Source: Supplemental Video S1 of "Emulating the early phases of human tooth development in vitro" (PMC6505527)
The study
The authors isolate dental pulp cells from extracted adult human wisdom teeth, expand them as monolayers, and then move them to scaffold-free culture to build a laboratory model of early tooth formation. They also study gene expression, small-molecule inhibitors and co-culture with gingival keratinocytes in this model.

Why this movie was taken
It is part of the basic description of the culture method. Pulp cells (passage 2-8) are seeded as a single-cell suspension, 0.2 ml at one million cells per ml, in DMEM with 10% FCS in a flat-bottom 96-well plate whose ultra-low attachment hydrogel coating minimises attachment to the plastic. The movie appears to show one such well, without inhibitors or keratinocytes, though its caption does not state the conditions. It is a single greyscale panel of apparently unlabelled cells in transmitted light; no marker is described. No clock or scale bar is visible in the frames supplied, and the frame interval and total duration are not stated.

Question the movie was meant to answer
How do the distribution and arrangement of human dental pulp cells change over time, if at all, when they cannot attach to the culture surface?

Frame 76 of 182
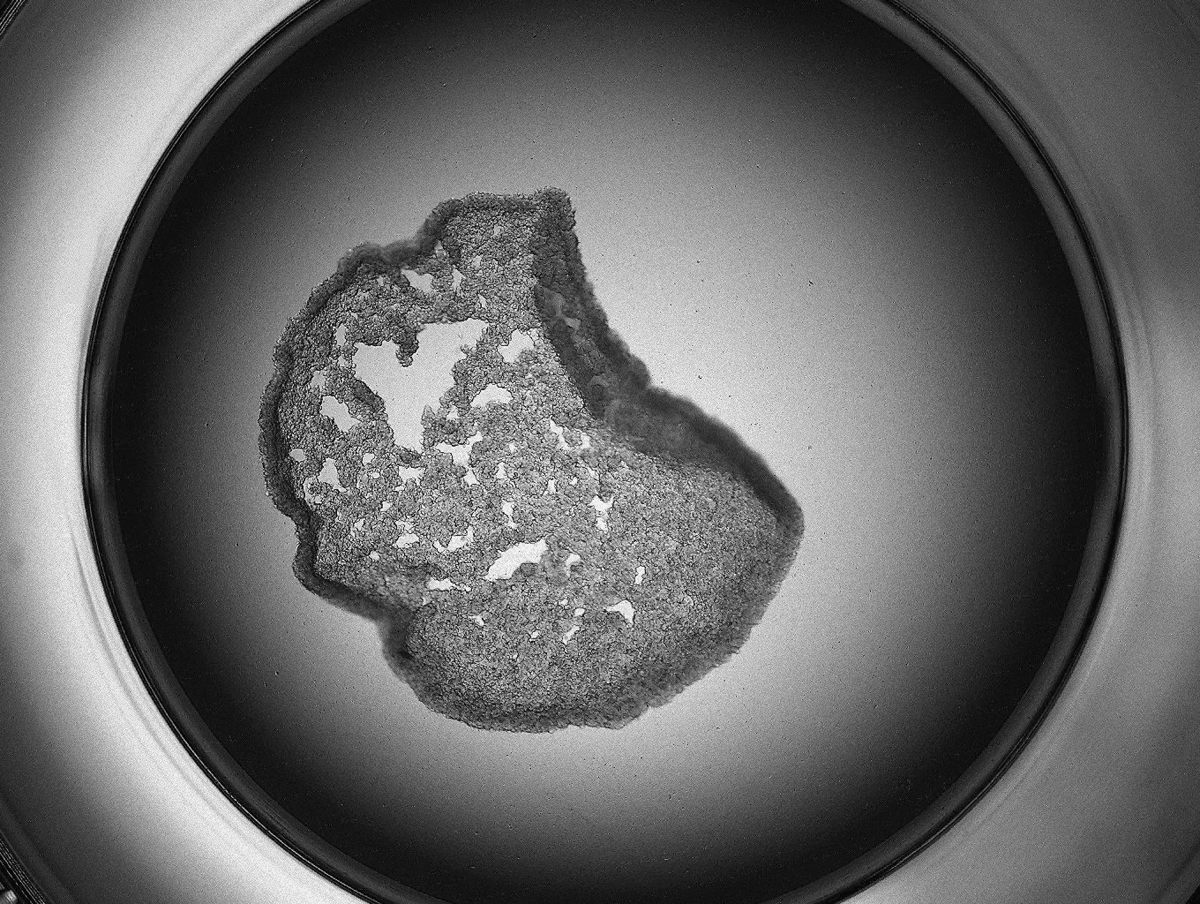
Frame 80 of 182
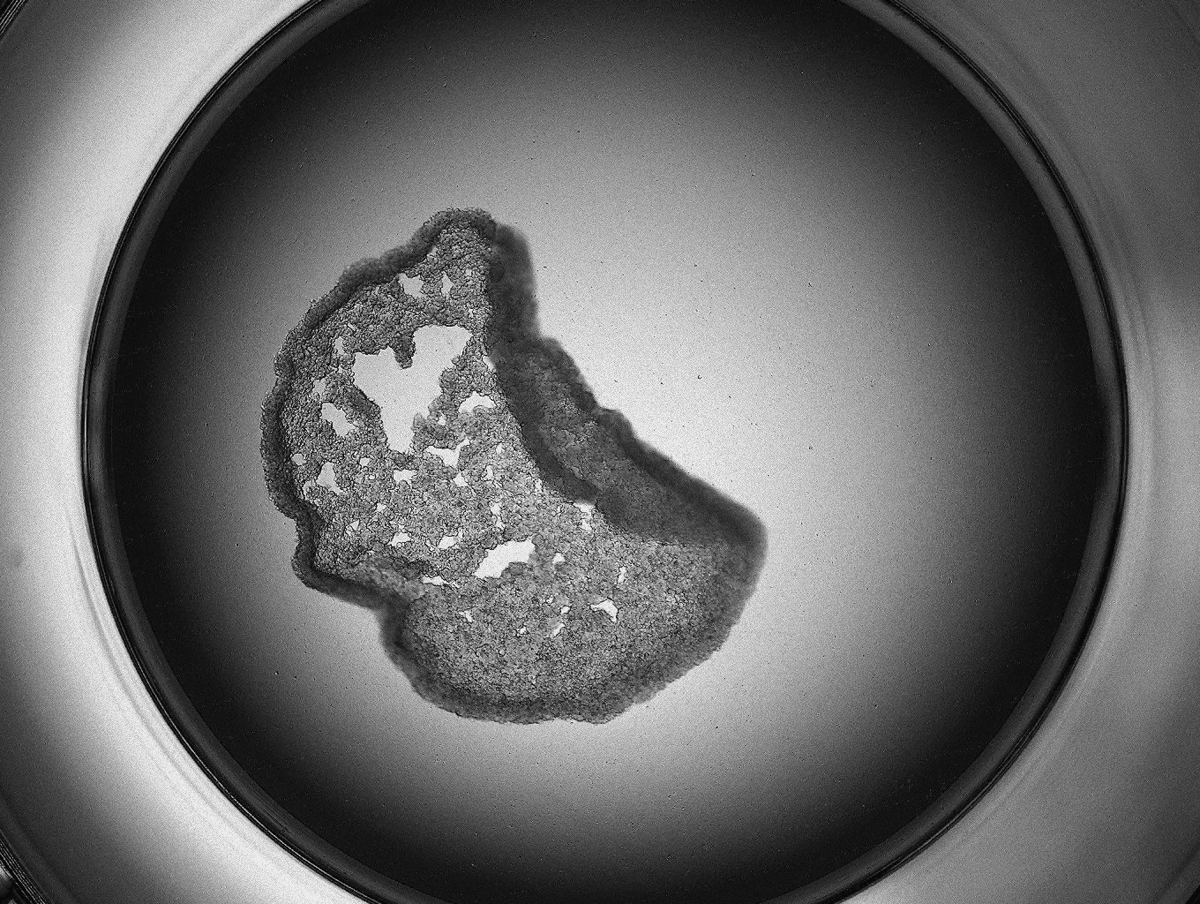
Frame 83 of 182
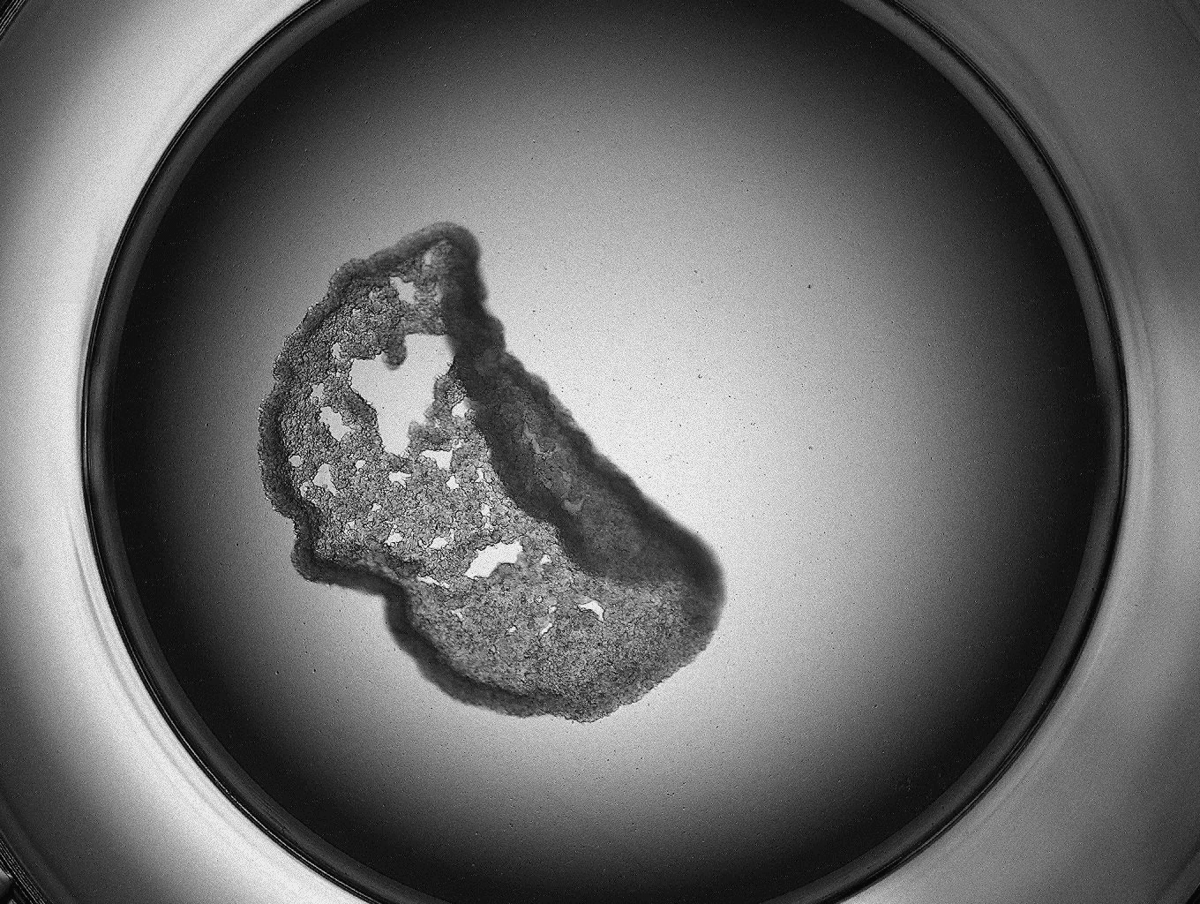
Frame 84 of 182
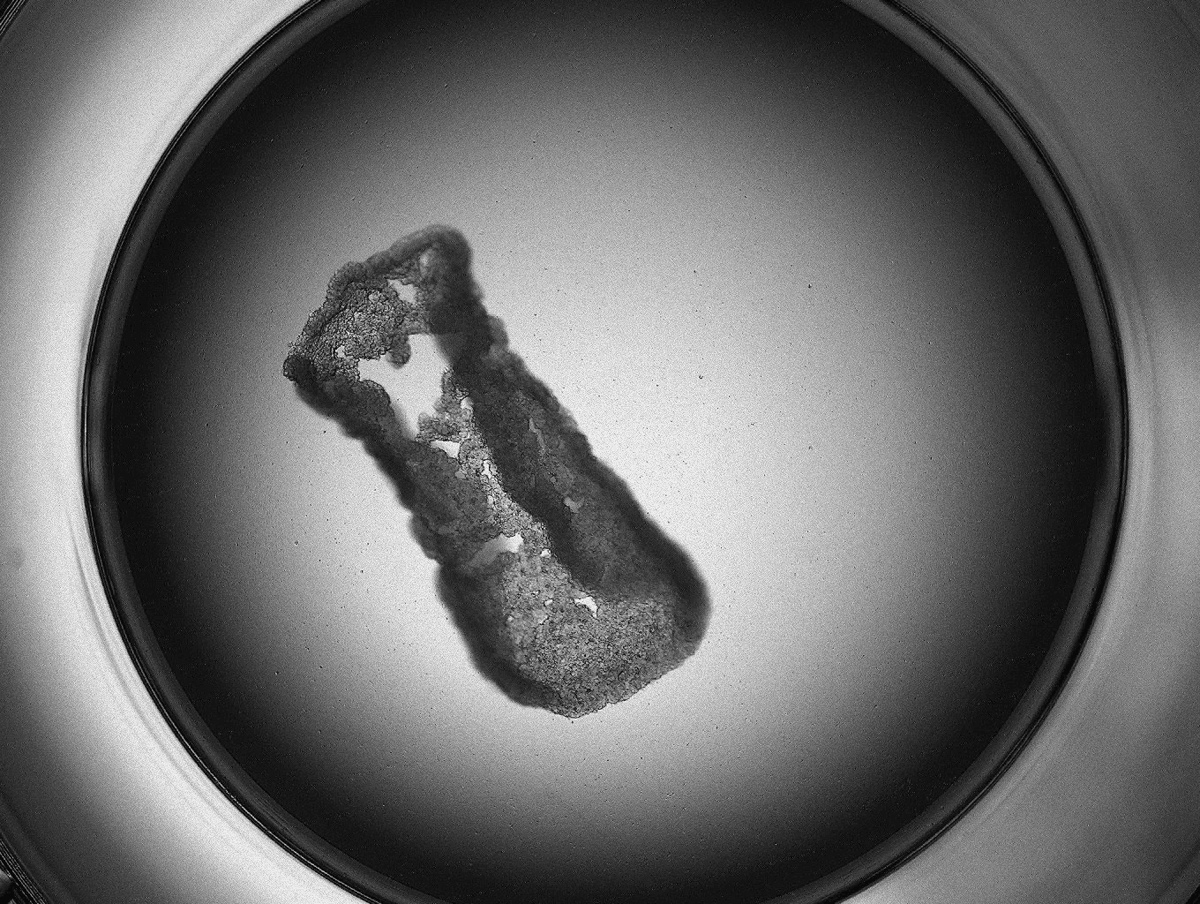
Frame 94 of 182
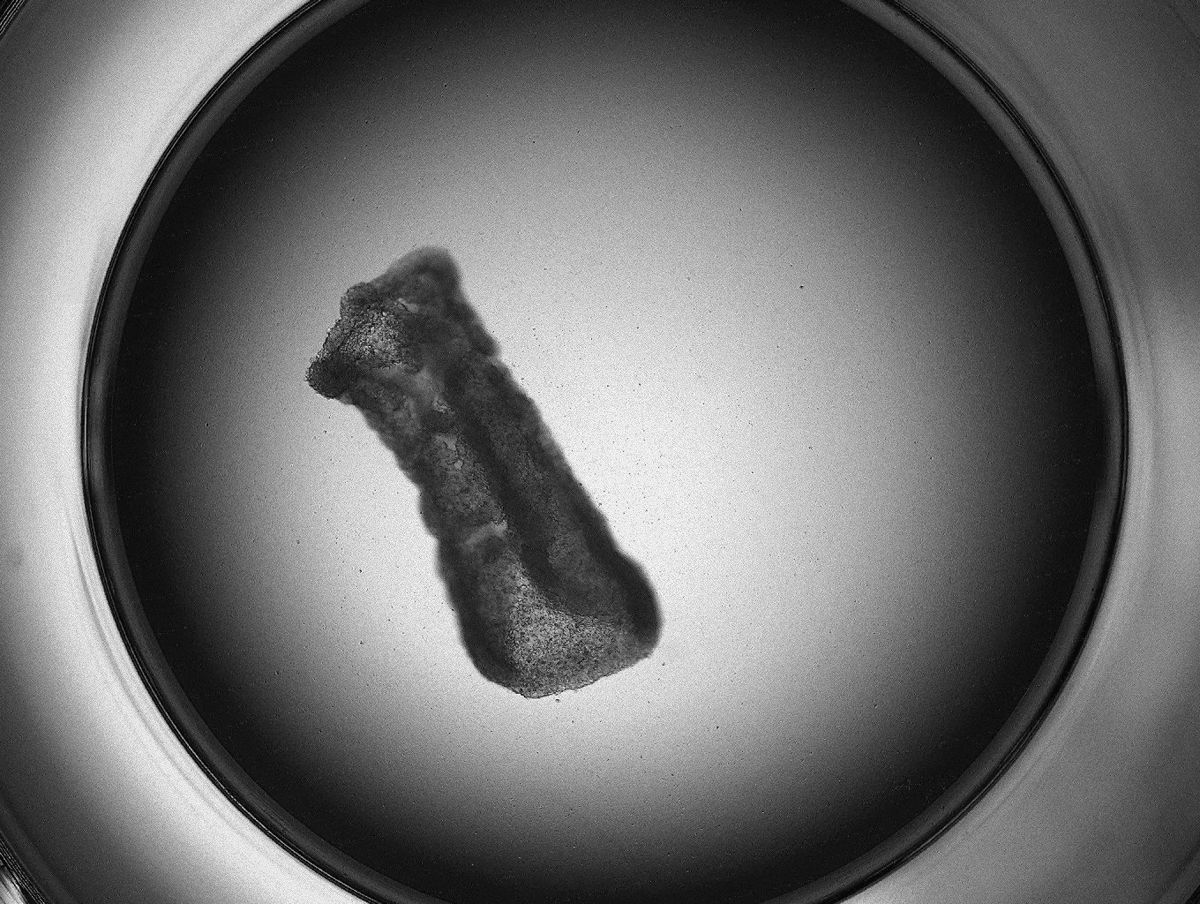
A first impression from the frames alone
The second fold swings in within a single frame step, while the first took several frames. Seen: between frames 83 and 84 most of this margin jumps inward as a flap and the footprint falls by about a quarter. The lower end, the first flap and floor specks hardly move. The rim of part of this margin was already darkening and straightening at frames 81-83. Inference: either stored contractile tension is released when weak residual adhesion fails, or a curling elastic edge passes a bending threshold and snaps over. The lack of displacement elsewhere fits a local hinge better than relaxation of the whole sheet.

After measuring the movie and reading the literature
Stalled sheet edge flips over within two frames
In one well, a contracting sheet of human tooth-pulp cells folded gradually along one side, while part of its opposite edge stood still for roughly 70-90 minutes and then flipped inward within two image steps of about ten minutes each; why it waited and let go was not tested.

One event, one well, one movie: nothing below has a replicate, and adhesion, force and true speed could not be tested.

Human dental pulp cells, denied a surface to grip, knit into a porous sheet that contracts, curls at its rim and folds into a bar. The first reader noticed that the second fold looks far faster than the first. It does. Footprint loss runs at 3.5-6% per frame, then 25% between frames 83 and 84 and 15% in the next. The left edge, nearly still for eight steps, moves up to 106 px; the first fold reached about 33 px in a step. Frame 84 shows a dark double layer along a new edge about 400 px long. The well rim does not move, and the right margin moves less than usual, so a long gap is unlikely.

Two details need changing. The fold takes two steps. And the rest of the sheet is not quiet: the lower body moves left two to three times faster than before, then its bottom and right edges another 24-28 px. That looks like recoil and argues against a purely local hinge. The first fold also began with a jump, at 70-71, so the contrast is one of degree.

Why did the edge wait? In 8 of 8 steps before the event the sheet drifted left, and in 6 of 8 it converged within 60 px of its left edge; afterwards drift was indistinguishable from zero in 7 of 10 steps. Internal tension alone should not carry a sheet sideways, so I infer weak restraint on the left that failed. The lower margin crept for about four frames before the upper half jumped. But the evidence is mixed. The left edge had been free to move at frames 70-75, earlier drift converged well inside it, and drift took three steps to fade after the flip. I put release at about even odds; an elastic snap of the curled rim is the main rival, and both may act.

The paper's Figure 3a shows this well at 12 and 24 h, matching about frames 72 and 140-145, hence about 10 min per frame (inferred). The flip took at most about 20 min after a 70-90 min stall, and need not be a snap. The paper credits tension but shows only stills either side. Its control well in Figure 5d ends compact, not bar-shaped.

Fibroblast sheets elsewhere peel in 5-25 min, stall at pinned points and sometimes fold. What is left as new is one such case in pulp cells on a low-attachment surface.

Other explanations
(1) Elastic curl or snap-through of the thick contractile rim, without adhesive release (about 30%). For: dark curled rim, creep at 80-83, a mobile margin at 70-75. Against: does not by itself explain the leftward translation in 8 of 8 steps. Can act together with release; the movie cannot separate them.
(2) Speed alternative, compatible with either cause: a smooth fold undersampled at about 10 min per frame. Nothing here excludes it. Fibroblast sheets peel in 5-25 min (PMC13274700).
(3) Knock, medium flow or handling (about 12%). Against: rim unmoved, precursor creep. A short disturbance or convection cannot be excluded; speck matching is weak.
(4) Missing frames (about 5%). Against: the right margin shows no excess movement. Even sampling inferred from Fig 3a does not test this one step.
(5) Uniform contraction, not folding (under 3%). Against: double-layer band and sharp new edge. The formal mirror-image test was not decisive.

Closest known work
Nearest: PMC13274700 (opened, passages): NIH-3T3 fibroblast sheets peel from PDMS in 5-25 min, stall at pinned points, contract; about 10% roll or fold. Same: contractile sheet, stall at pinned points, minute-scale release, folding. Differs: adhesive substrate, edges cut, folding attributed to fluid. LEFT AS NEW: only that a stall and flip occurs in dental pulp cells self-assembling on an ultra-low-attachment surface, once.
PMC10008632 (opened, passages): smooth-muscle sheets tear off when contractility exceeds adhesion; blebbistatin delays it. Differs: adhesive substrate, rounding rather than flap folding.
PMC8046983 (opened, passages): MSC sheets detach within 30 min on cooling and contract. Differs: induced release, no flap reported in passages.
PMC6018151 (opened, passages): reconstituted actomyosin sheets kept from sticking contract from the edge and buckle at the periphery; supports rival 1.
PMC8896829 (opened, passages): mechanical bistability in fly embryo folding; analogy only.
PMC6073779 (opened, passages): scraped dental pulp sheets round up in low-binding plates; end points only.

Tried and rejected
First texture segmentation captured the whole well; replaced by background-normalised segmentation. First hinge fit mixed both sides, and the mirror-image fold test gave correlation 0.72 against 0.69 for no fold: not decisive, not used; hinge refitted on the left. Low-correlation texture shifts at 84->85 not trusted; outline used. Gradient loss in the flap cannot separate defocus, overlap and blur. Absorbance falls 13% at the fold, expected from overlap but not diagnostic. The claim that contraction centred on the left margin throughout and stopped at once on release was rejected by a check. One registration call failed on a software argument. Searches 24 and 36 found nothing relevant on curling cell sheets.

